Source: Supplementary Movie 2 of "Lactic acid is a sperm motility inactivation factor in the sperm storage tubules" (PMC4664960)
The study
Birds store ejaculated sperm in small tubules of the oviduct, at the junction of uterus and vagina (utero-vaginal junction, UVJ). The authors ask whether substances from this tissue affect sperm motility, and test tissue extracts and purified fractions on ejaculated quail sperm in vitro.

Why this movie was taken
It shows ejaculated Japanese quail (Coturnix japonica) sperm suspended in Hank's balanced salt solution (HBSS) with no tissue extract added. It appears to be the comparison for Supplementary Movie 1, in which sperm are exposed to the part of a UVJ extract that passes a 10 kDa filter. Single panel, greyscale; no fluorescent marker or genetic modification is mentioned. The type of microscopy is not stated for this movie. The methods say sperm were incubated at 39 °C in all experiments. Recorded with a high-speed camera at 200 frames per second; whether every recorded frame is kept in the file is not stated. No clock or scale bar is visible in the frames seen.

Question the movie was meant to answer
How do ejaculated quail sperm behave in plain salt solution, as a reference for sperm given the extract fraction?

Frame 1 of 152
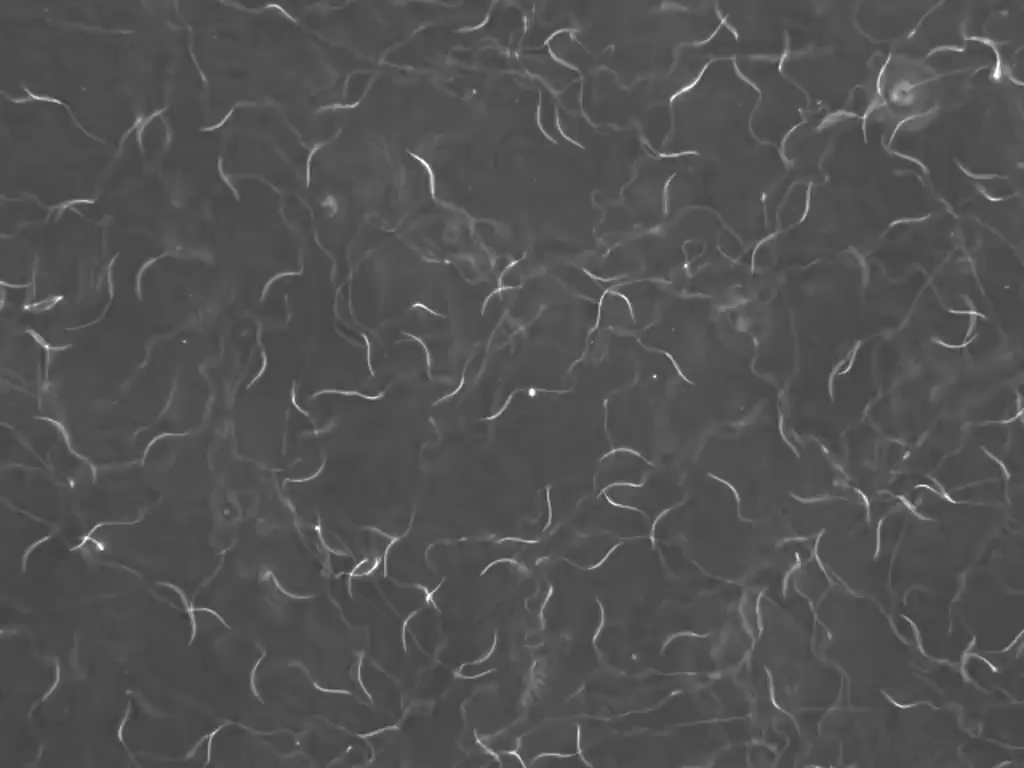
Ejaculated quail sperm are long, thread-like cells. Each has a slender, often curved head made of condensed nucleus capped by a small acrosome, then a midpiece wrapped in mitochondria, which in quail takes up most of the tail. Dynein motors in the axoneme burn ATP to bend the flagellum and drive the cell forward, with calcium and pH tuning the beat. In the hen, some sperm enter tubules at the utero-vaginal junction and survive there for days, and how their motility is controlled during storage is the question behind this study. Here the sperm have only salt solution, so the movie probes the movement they can sustain without the tissue's substances.

The sperm are dispersed at fairly high density with no common heading. The short, bright arcs are most likely the dense heads, while far thinner, fainter tails trail from them in waves. Several cells cross or touch in small knots, but most lie separately, so no mass agglutination is evident. Many tails carry bends, and some are smeared or cannot be traced, which fits active beating but could also reflect tails leaving focus. One frame cannot show who is swimming; progress of the heads and travelling tail bends will decide that.

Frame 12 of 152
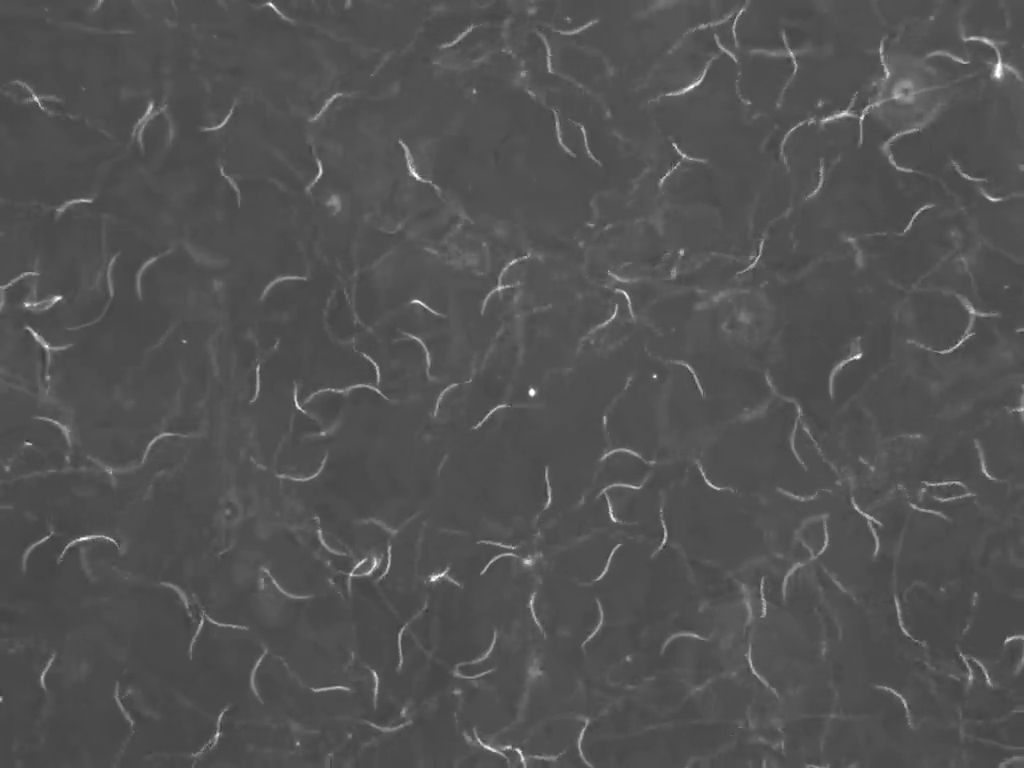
Most of the sperm that can be followed, about three in five, are swimming in salt solution alone. Several advance along their own long axis, such as the near-parallel pair in the upper centre, which shifts by about half a head length. Neighbours progress in different directions while still cells beside them keep their place, which argues against fluid drift and for flagellar thrust. The swimmers' heads pass from a C through a shallow S to the opposite C without changing length. A condensed nucleus should hardly bend, so a stiff, curved head is probably rolling about its long axis as the tail drives the cell forward.

Other heads, especially the isolated arcs in the left and lower parts of the field, hardly move. They could be immotile, or held at the glass surface while their tails still beat; the faint tails do not settle which. Crossing cells mostly stay local, and no larger clump forms. If every recorded frame was kept, this spans only about 55 ms, roughly two thirds of a turn for a typical swimmer, so lasting progress cannot yet be judged.

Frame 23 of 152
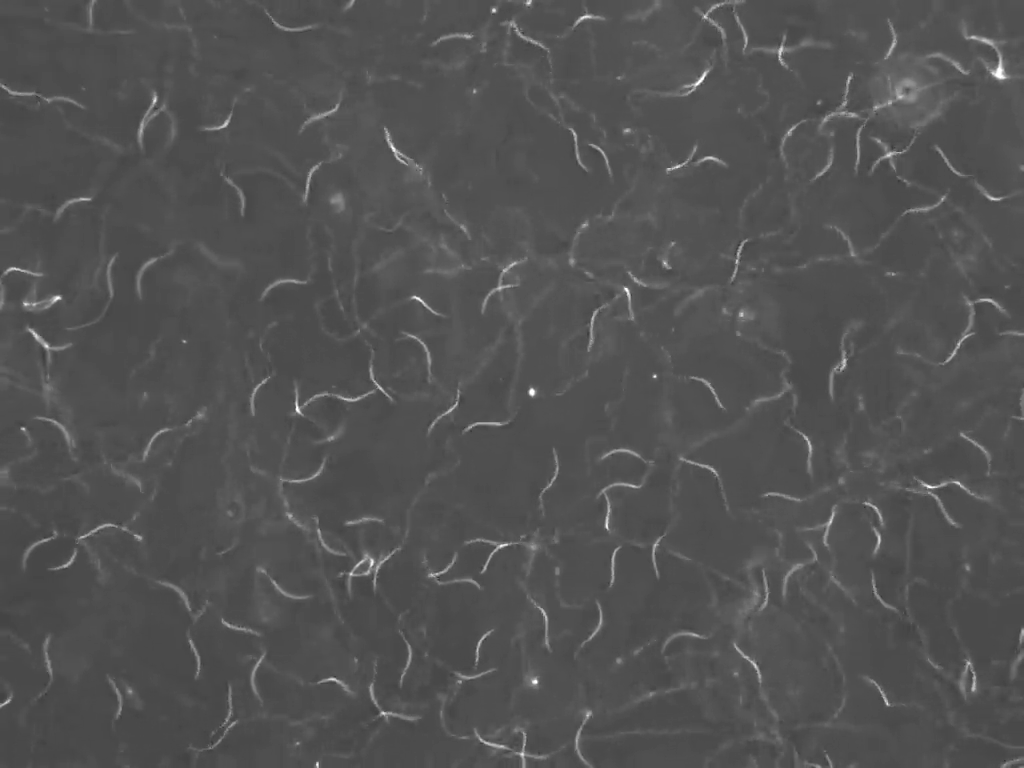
The swimming sperm keep up a rhythmic roll in salt solution alone. One cell right of centre shows this best: its curved head passes through an S to the opposite curve and back while the cell moves on by roughly half a head length. The upper-centre pair also keeps its heading as both heads reverse their curve. If every recorded frame was kept, the followed cell's turn takes about 55 ms, or near 18 turns per second. The head keeps its length, and its strongest curve matches that of the still heads, so a stiff, slightly helical head is probably rolling as the flagellum drives it. A bend passing down a flexible front end would look much the same from above.

Several arcs in the left and centre keep both position and curvature through the same period. A head held at the glass by a vigorously beating tail should rock, so these cells are more likely immotile or barely beating. A Y-shaped crossing in the upper right opens into a looser contact, and another lower left separates, suggesting chance encounters rather than firm adhesion.

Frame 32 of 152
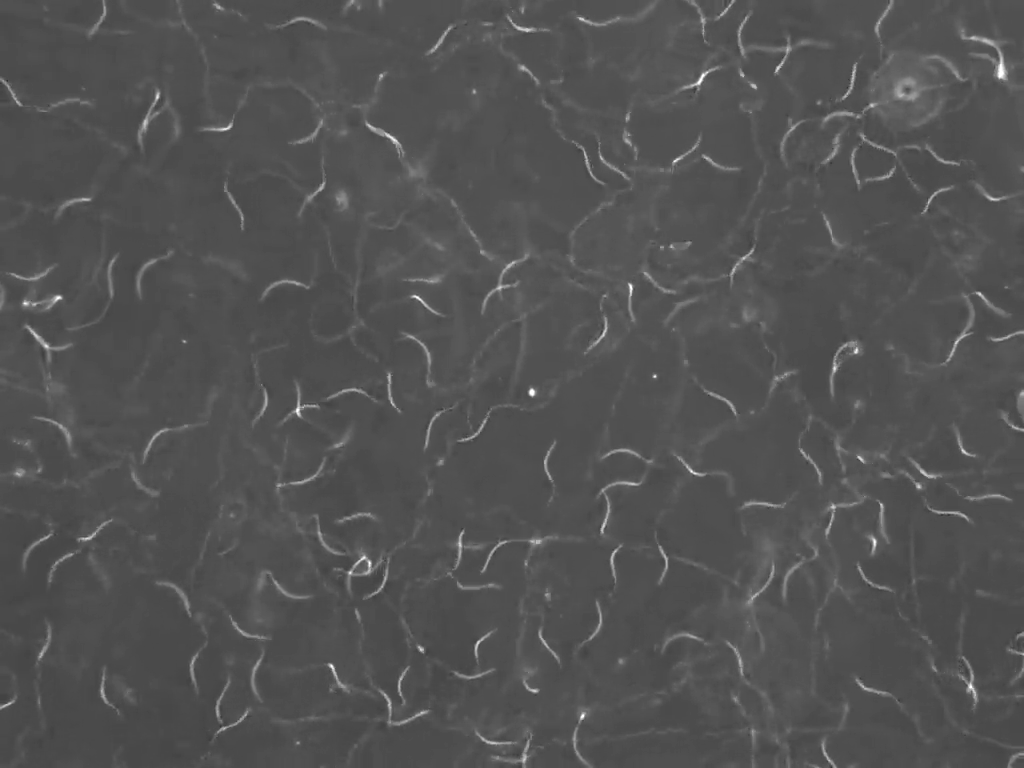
The motile sperm go through roughly another beat cycle, so the rhythm in plain salt solution holds at about the pace estimated before. The curved head right of centre reverses its bend within three or four frames, then swings back toward its starting shape as the cell creeps forward. The upper-centre pair also keeps advancing side by side, trailing wavy tails, so its propulsion is sustained.

Beating and progress do not always go together. A cell above and right of centre swings its head through opposite curves while its tail sweeps sideways, yet it ends almost where it began. It is probably snagged at the glass or by a neighbour's tail, though one beat is too short to exclude slow progress. Several arcs in the left and centre still neither travel nor rock, supporting the view that they are immotile or nearly so. In the upper right, crossing cells rearrange into a loop, still without clumping more widely.

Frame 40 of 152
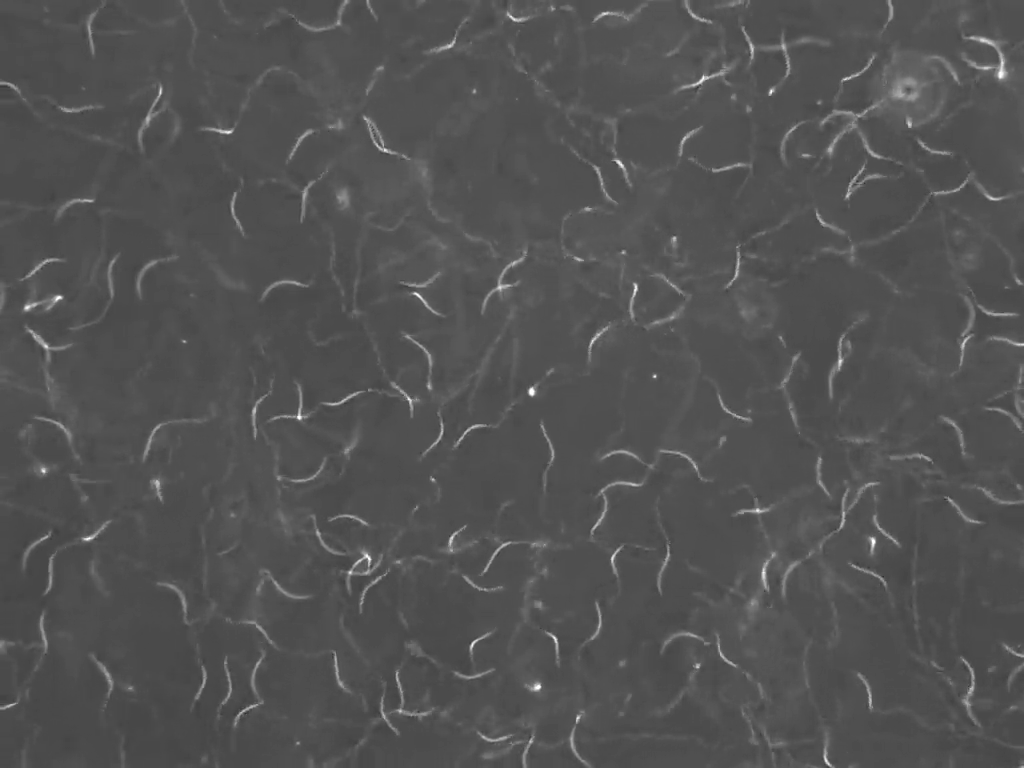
The motile sperm keep beating through most of another cycle, about 40 ms if every frame was kept. The cell right of centre reverses the curve of its head over about three frames and creeps on, and the upper-centre pair again advances side by side. Plain salt solution therefore still supports coordinated bending and forward thrust in these cells.

In other cells the beat is not turned into travel. In the right half, one curved head inverts its curvature while its junction with the tail barely shifts, probably because the cell is held at the glass or by a neighbour. In the upper right, two heads that enclosed an open loop fold into a narrow V, still meeting at one end. Beating tails probably swing them about this contact, but crossing at slightly different depths could look similar, and the time is too short to call it adhesion.

Many arcs in the left and centre remain fixed in place and shape, though a cell near the left edge reverses its curve, so active and inactive sperm lie intermixed.

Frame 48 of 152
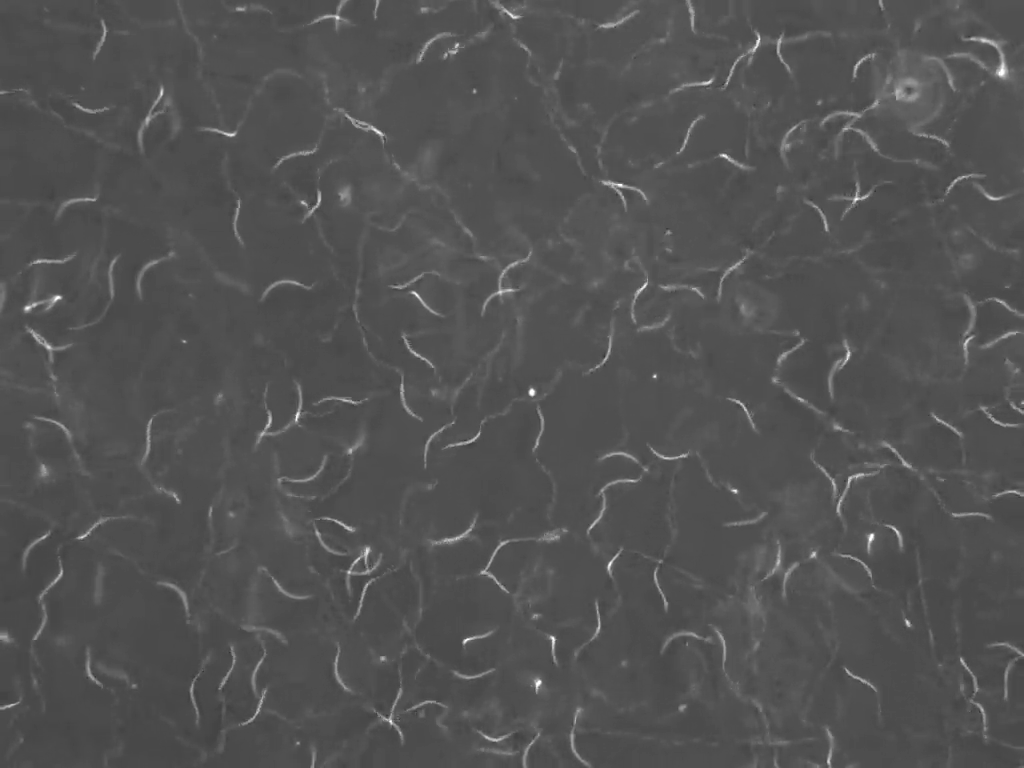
The motile sperm keep rolling and creeping forward in salt solution alone, and the cell right of centre has slowed. Its head needs about seven frames to pass from one strong curve, through a shallow S, to the opposite curve. If every frame was kept, this half turn takes about 35 ms, near 15 turns per second against about 18 at first. A planar arc rolling over would look straight midway, so a stiff head must be slightly helical to show an S. Its wavy tail becomes visible behind it midway, linking the head's movement to the flagellum.

The upper-centre pair advances, but its heads now fan apart from a crossing point, so these cells are close neighbours rather than a rigidly joined unit. In the upper right, the V opens into an X as the contact shifts from the heads' ends to their middles. That favours sliding or overlapping at different depths over fixed adhesion at the ends.

Several arcs on the left still keep their place and curve, so the inactive fraction persists.

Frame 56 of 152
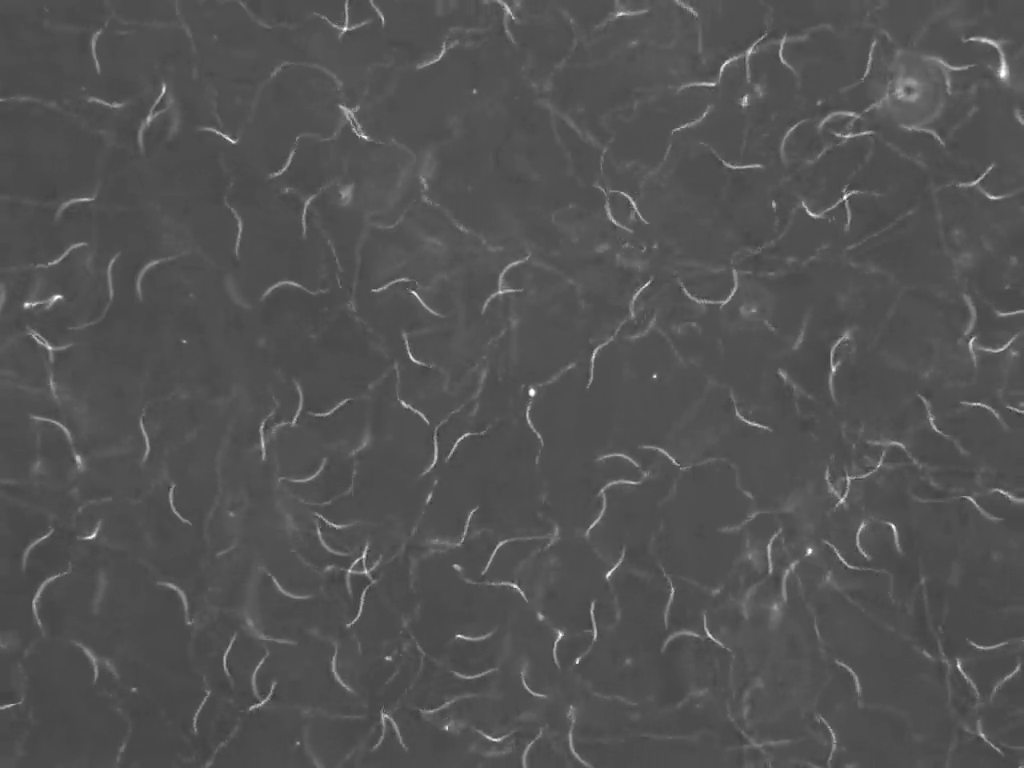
The swimming sperm complete another half turn in plain salt solution, close to the slower pace noted last time. The cell right of centre again passes through an S before its curve reverses and deepens over about six or seven frames; if every frame was kept, two such half turns give roughly 14 per second. The still heads hold arcs of the same length and depth, which favours a stiff helical head rolling. A bend running along a flexible front end, or some visible midpiece, remains possible.

The upper-centre pair advances about half a head length while its heads bow apart into a lens. Their opposite curves show that close neighbours need not roll in step. In the upper left, a second pair swims with its heads overlapping so closely that it has looked like one thick cell since the first frame. Right of the upper-centre pair, another sperm glides forward, reverses its curve and meets a neighbour's head end to end, so swimming itself creates new contacts; this is not evidence of adhesion. Several heads on the left still neither bend nor move.

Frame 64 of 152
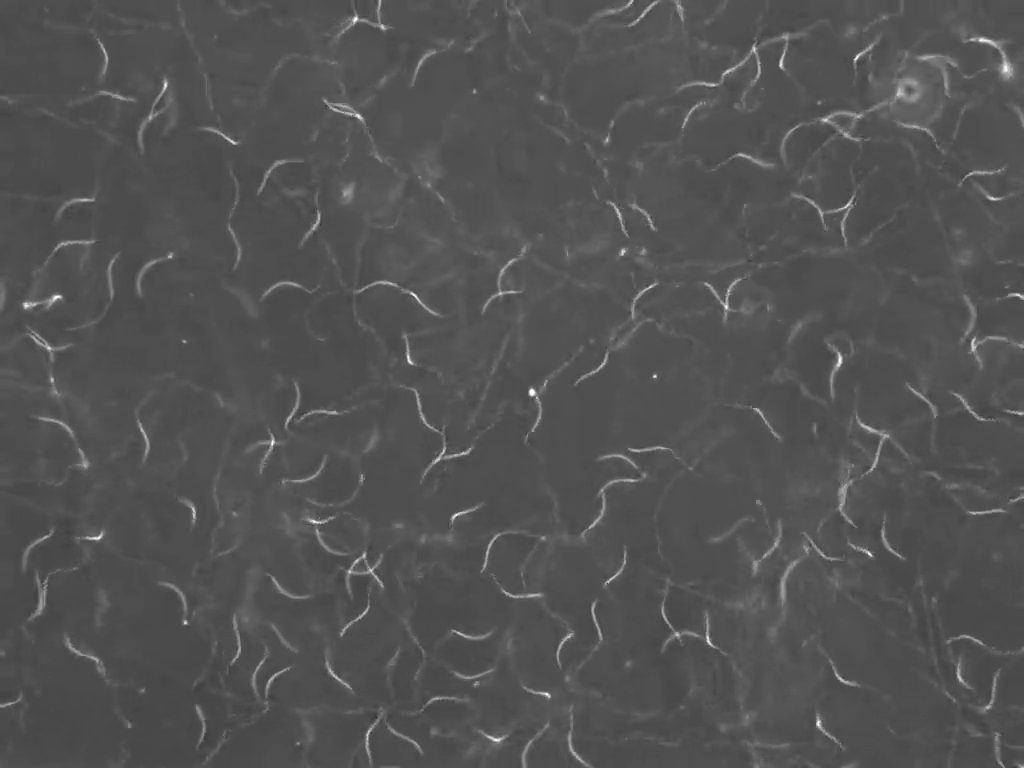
The motile sperm complete about another half turn in salt solution. The cell right of centre keeps its curve, passes through an S-shape and reverses within about three or four frames, then flattens more slowly as it advances by nearly 0.4 head length. If every frame was kept, its recent full turns last about 70 ms against 55–60 ms at the start, so this cell has slowed gradually. Other swimmers as a group show no such slowing, so the cause is probably local, such as drag near the glass or neighbours.

The upper-centre pair opens from a lens into two separate heads that still point the same way, further evidence that they are not bound. To their right, the heads that met end to end fold from a U into a V as both curves reverse. Their contact stays nearly in place, so it could be brief adhesion or simply crowding, and one head now slightly overlaps the other.

Many arcs on the left remain still, though one lower-left cell bends.

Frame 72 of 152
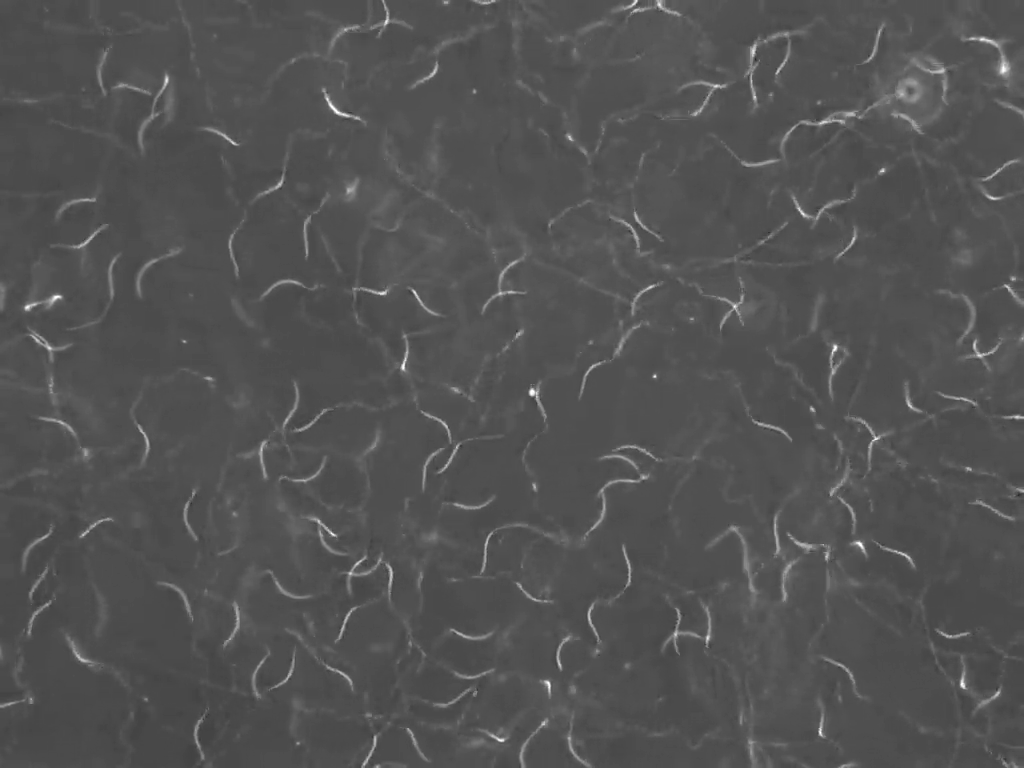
The motile sperm complete most of another half turn in salt solution. The cell right of centre reverses its curve within about three frames, relaxes while creeping forward by about a quarter of a head length, and ends in a shallow S. The new curve appears at the front while the rear keeps the old one. A stiff helical head rolling about its axis would give this front-to-rear order, and so would bends that start at the head end and pass backward.

Contacts between cells are being remade. In the upper right, one of three linked heads pulls clear within about two frames, leaving the other two joined in an open V. The heads that formed a V right of the upper-centre pair become an X as one extends past the other, which weakens my suggestion of brief end-to-end adhesion. Beating tails probably drive both changes, with weak surface contact at most.

Several left-hand arcs still do not move, but a cell near the left edge bends into an S.

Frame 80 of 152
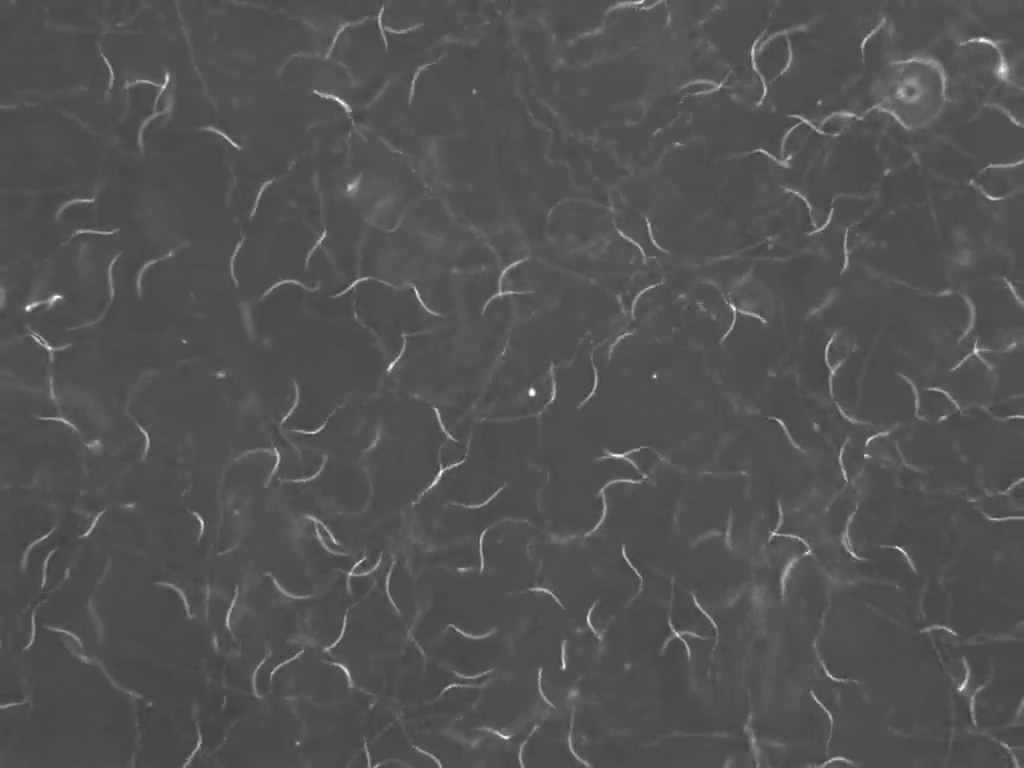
The motile sperm go on rolling in plain salt solution. In the cell right of centre, a shallow S becomes a pronounced arc within about three frames, then returns to a shallow S over the next five while the head creeps forward about a third of its length. If every frame was kept, spacing the two S-shapes about eight frames apart fits half a turn and supports about 12 turns per second, slower again for this cell.

The upper-centre pair bow into a lens, then run almost parallel with matching S-bends, so their relative phase appears to vary. This suggests brief alignment rather than locked beating. To their right, the X opens into an inverted V around nearly the same contact, so those cells may be snagged there after all. Farther right, a tight loop opens within about three frames, but its two heads still cross, so a change of shape need not mean release.

On the left, some heads reverse their curve beside others that stay fixed, so this side is less uniformly inactive than I implied.

